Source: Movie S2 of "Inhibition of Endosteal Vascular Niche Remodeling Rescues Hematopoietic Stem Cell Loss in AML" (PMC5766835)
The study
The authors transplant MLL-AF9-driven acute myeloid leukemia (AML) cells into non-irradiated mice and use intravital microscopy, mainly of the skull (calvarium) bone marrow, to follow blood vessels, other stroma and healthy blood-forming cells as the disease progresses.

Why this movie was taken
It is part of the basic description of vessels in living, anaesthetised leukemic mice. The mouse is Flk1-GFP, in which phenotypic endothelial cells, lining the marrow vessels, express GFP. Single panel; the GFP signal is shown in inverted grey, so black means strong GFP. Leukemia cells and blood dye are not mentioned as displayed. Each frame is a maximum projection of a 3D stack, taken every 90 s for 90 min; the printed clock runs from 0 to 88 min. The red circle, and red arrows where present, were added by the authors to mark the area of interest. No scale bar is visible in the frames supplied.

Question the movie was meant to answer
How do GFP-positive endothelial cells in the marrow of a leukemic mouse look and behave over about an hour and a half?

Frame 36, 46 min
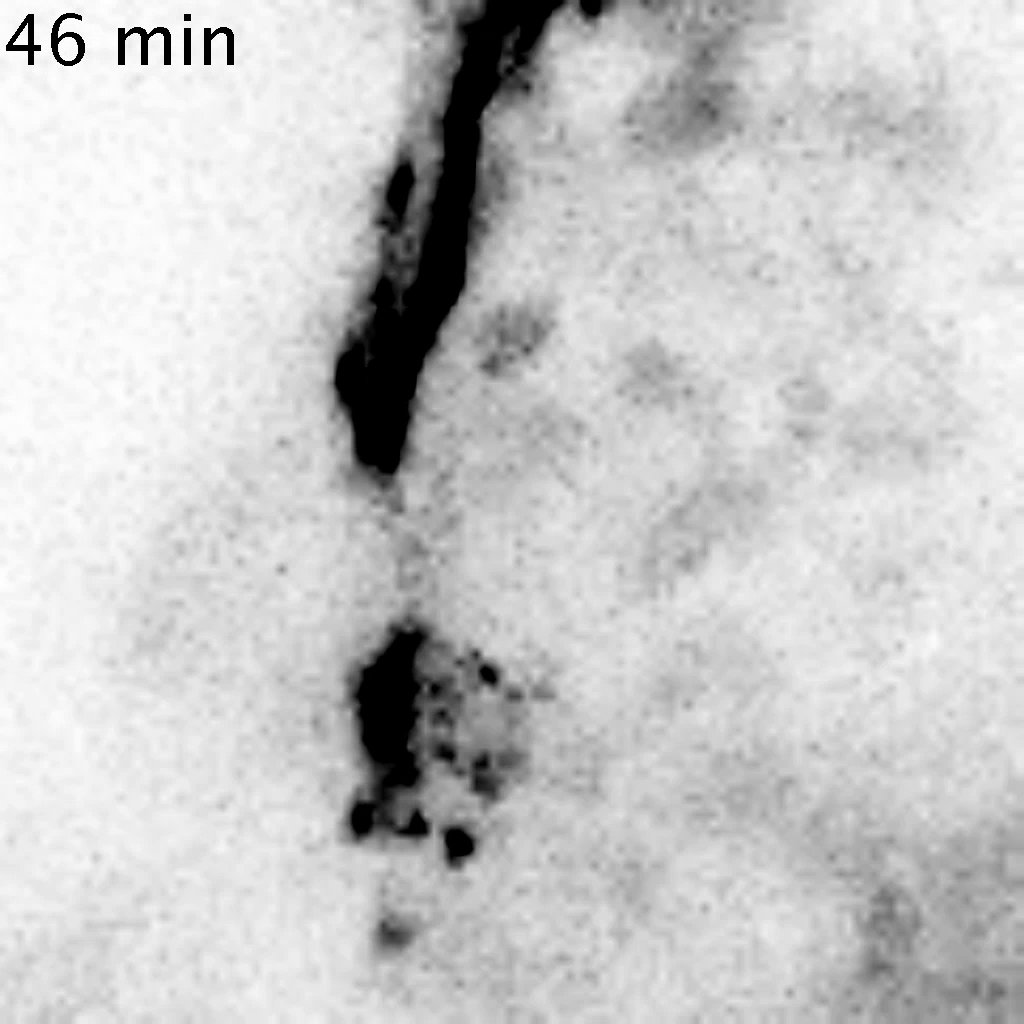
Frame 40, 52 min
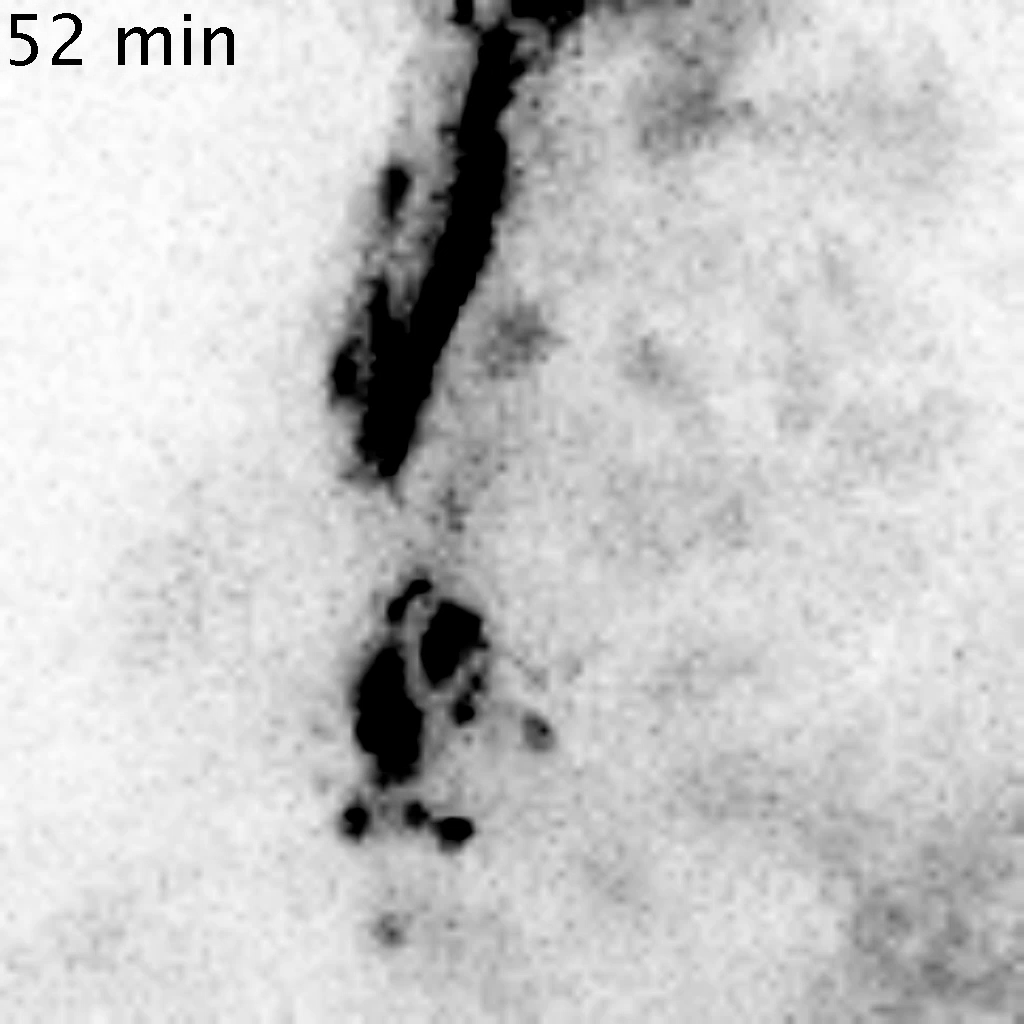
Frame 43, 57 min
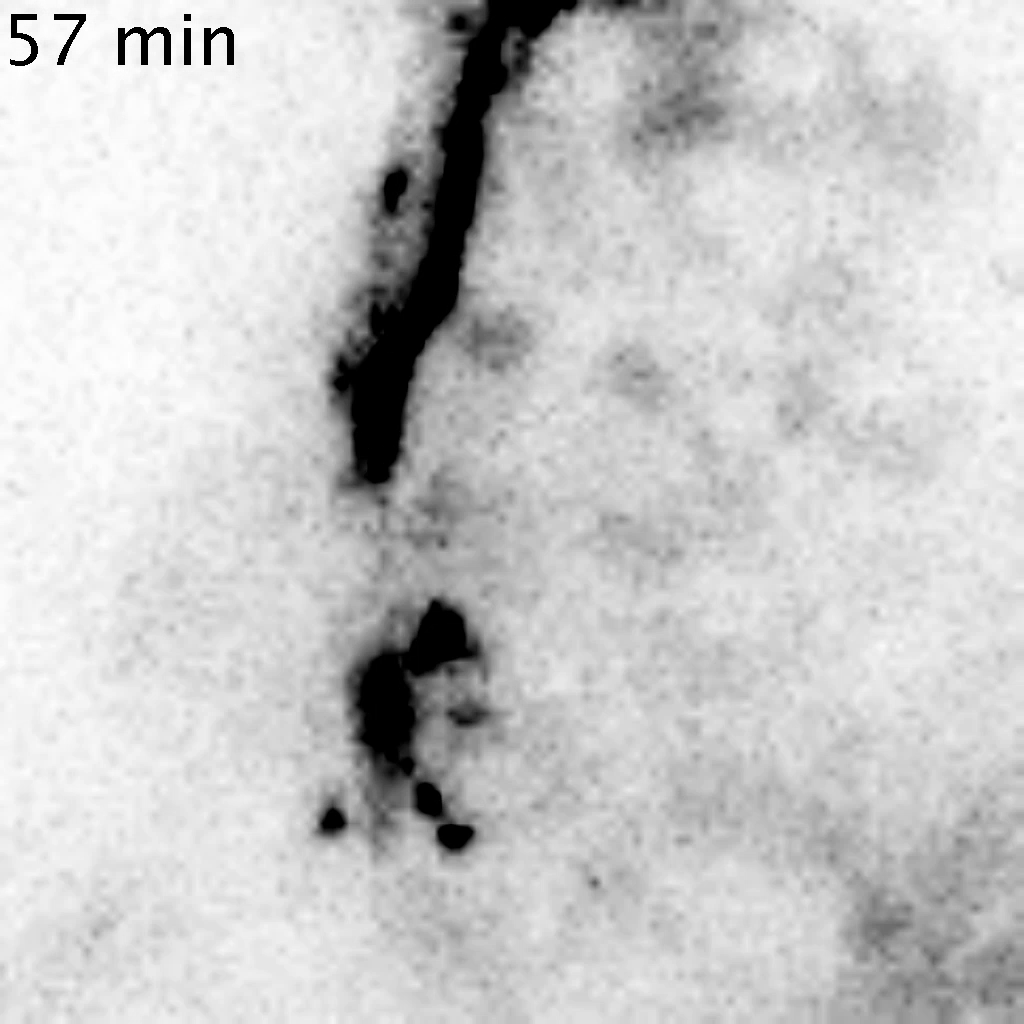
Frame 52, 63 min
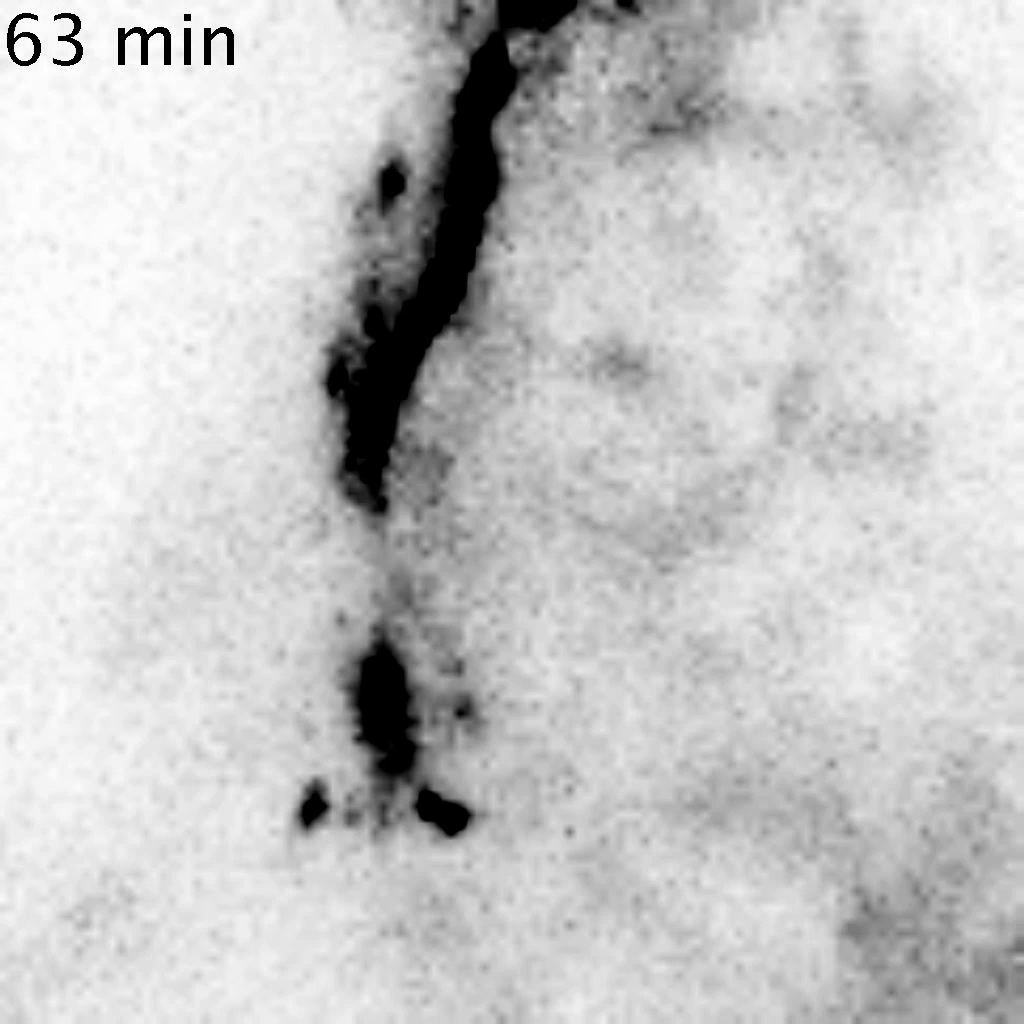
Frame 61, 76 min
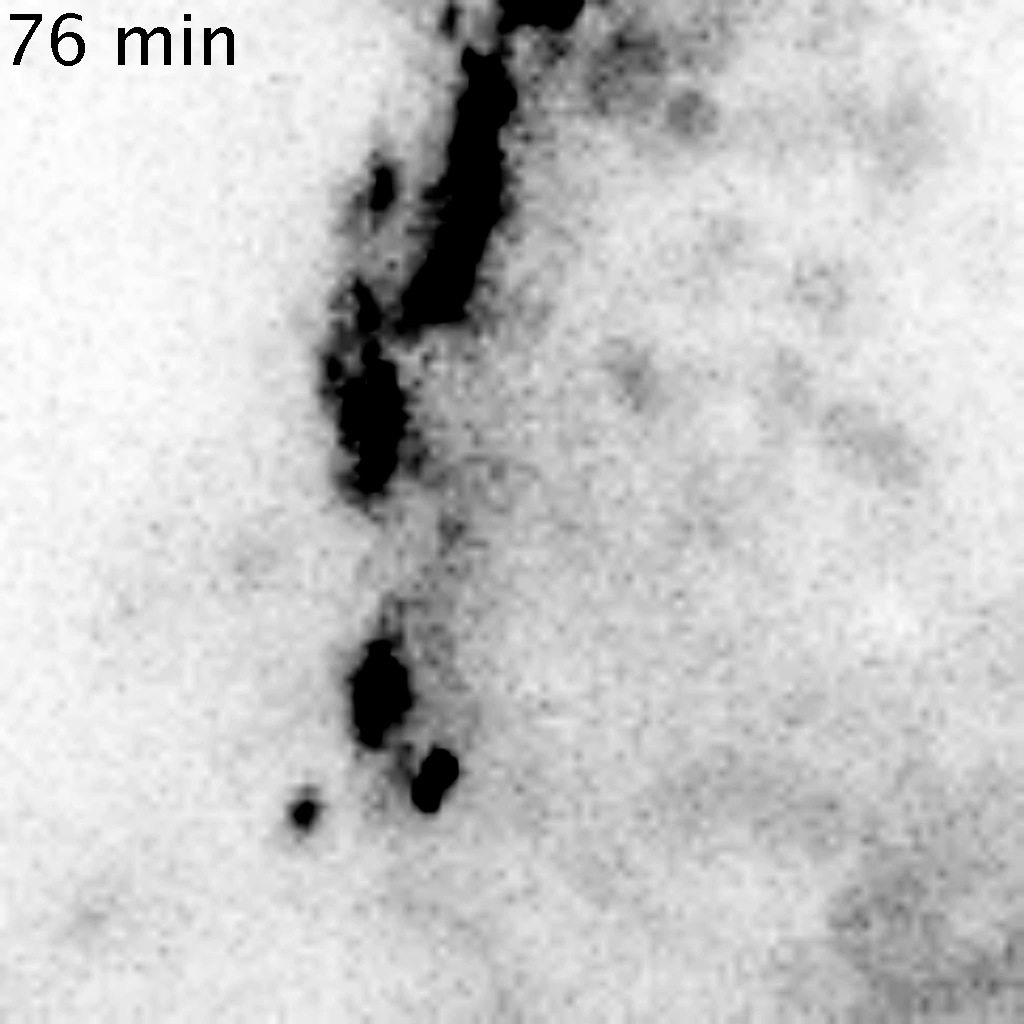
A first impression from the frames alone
A faint marrow cell comes to lie against the endothelium where the flank kinks and later parts. Seen: from about 43 min a faint, shape-changing cell lies close to the marrow-side flank. By 57–58 min it touches the apex of a new kink. A faint patch is still at that point at 61–67 min, and the strand is interrupted there at 70 min. The notes mention the kink and the cell at the break separately. The new point is the order at one site: approach, contact and bend, then parting. A useful internal comparison exists, because another faint cell lies against the straight flank further up the vessel at about 19–37 min and no break follows there. Known: leukocytes can deform endothelium and cross it, preferentially at junctions. Inference: a migrating or cytotoxic cell, a phagocyte or a leukemia cell may have loaded or opened a weak junction. The cell may equally have settled into a bend that formed for another reason, or only overlap it in projection.

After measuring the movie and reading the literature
A dim cell meets a failing marrow vessel
In one movie of a leukemic mouse, a faint cell moves up against a vessel-lining strand, the strand bends there and thins about 25 minutes after first touch, but this happened once, and of two clear contacts followed only one was followed by damage, so the cell cannot be blamed.

The needed tests cannot be run on this file: depth, cell identity, blood flow and contact frequency are all missing. What follows is one sequence on one strand.

Marrow vessels in leukemic mice can fall apart, and this movie is the paper's example. The question was whether a neighbouring faint cell marks where the upper strand fails.

The approach is real in projection. The cell moves 58 pixels toward the strand between about 35 and 57 min, of which about 20 are drift. It touches at 42-45 min and again at 55.5 min, earlier than the first reader stated. The flank is straight until 36 min; the kink index then goes from 0.00 to -0.26 at 43-48 min, -0.51 at 55-58 min and -0.74 at 60-66 min. Strict thresholds show a weak bend already at 37.5-42 min, so which came first is unresolved.

The 'parting' needs narrowing. A notch opens at 69-70 min, but at threshold 80 the two parts stay connected to the last frame, and at threshold 60 they separate in only two frames. After 60 min the faint patch cannot be told from endothelial GFP.

The counts do not favour a causal cell. Of two clear contacts, one was followed by thinning; the other lasted half an hour and nothing broke. A third stretch had dim signal beside it throughout and stayed whole. The strand separates more completely at its top end, from 79.5 min, about 300 pixels away.

Several measurements go the other way. The largest bend step coincides with renewed contact; the notch came before the full top separation; dim signal lay beside the top end as well. The strand widens, which could suggest contraction, but its area rises, part of the change is a single jump, and the background darkens, so focus or brightness may contribute.

Elsewhere in the paper, healthy cells cross GFP+ endothelium that looks intact afterwards. The text reports fragmentation and increased transmigration separately, and the passages read mention neither this cell nor the upper strand. The nearest paper opened, PMC11496675, describes endothelial fragmentation and immune cells carrying its debris in the same model. Only the local order in this one event is left as new.

My reading: a strand failing for other reasons, with the cell as bystander (about 50%) or drawn to the site (about 20%). A causal cell is about 12%. AML cells in this model carry GFP, so the cell could be leukemic (inference), but nothing here identifies it. The z-stacks, a blood dye and counts over many vessels would decide.

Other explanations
A. The cell causes or opens the weak point: about 12%. For: approach beyond drift, bend in register with contact, notch at that site. Against: one event; 1 of 2 clear contacts; top end separates more completely; bend not shown to follow contact.

B. The cell is drawn to an already failing site, or settles into the bend: about 20%. For: weak early bend at strict thresholds at 37.5-42 min; immune cells are known to carry Flk1-GFP debris (PMC11496675). Against: no GFP uptake seen; no bend before contact at threshold 80.

C. Projection overlap only: about 10%. For: maximum projection without depth. Against: the cell joins the flank, changes shape and stays at one point.

D. Remainder, about 8%: focus or brightness change imitates part of the bend and notch. For: the width jump at 60 min and the later general darkening. Against: the kink holds at thresholds 10-100.

Separately, about 50%: the patch after 60 min is an endothelial bleb or fringe, not the cell. This is compatible with all of the above.

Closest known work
NEAREST: PMC11496675 (opened, passages only). Same reporter, site and MLL-AF9 AML; endothelial vesicle budding, occasional complete endothelial fragmentation, annexin V+ and caspase-3+ endothelium, immune cells carrying GFP+ debris. Left as new: only the local order of one cell's approach, contact with bending, then thinning, in one event, cause untested.
PMC5766835 (source, opened): fragmentation and increased transmigration, reported separately.
PMC6028026 (opened): macrophages hug wound vessels and are needed for their regression, shown by ablation; another tissue, no leukemia.
PMC5031128 (opened): leukocytes open endothelial gaps that are then confined and closed.
PMC5598545 (title and abstract only): leaky marrow vessels in AML.

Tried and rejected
Drift as sole cause of the approach: rejected (58 px against about 20 px). Threshold artefact as cause of the kink: rejected from 55 min on, not fully for 38-48 min. First impression that the bend clearly preceded contact: not upheld at threshold 80, weakly present at 10-60. My earlier wording that both partings were nearly synchronous and that the strand contracts from both ends: withdrawn after rereading checks. First tracker lost the cell before 54 min; replaced by hand-guided centroids, of which frames 33, 34, 40 and 42 give unusable gaps because cell and strand merge. The left-knob match after 66 min hit its search limit and was discarded. Kink values after about 70 min vary widely (-0.4 to -2.7) because the flank is no longer one edge. Searches found no direct match for contact-triggered endothelial fragmentation in marrow.

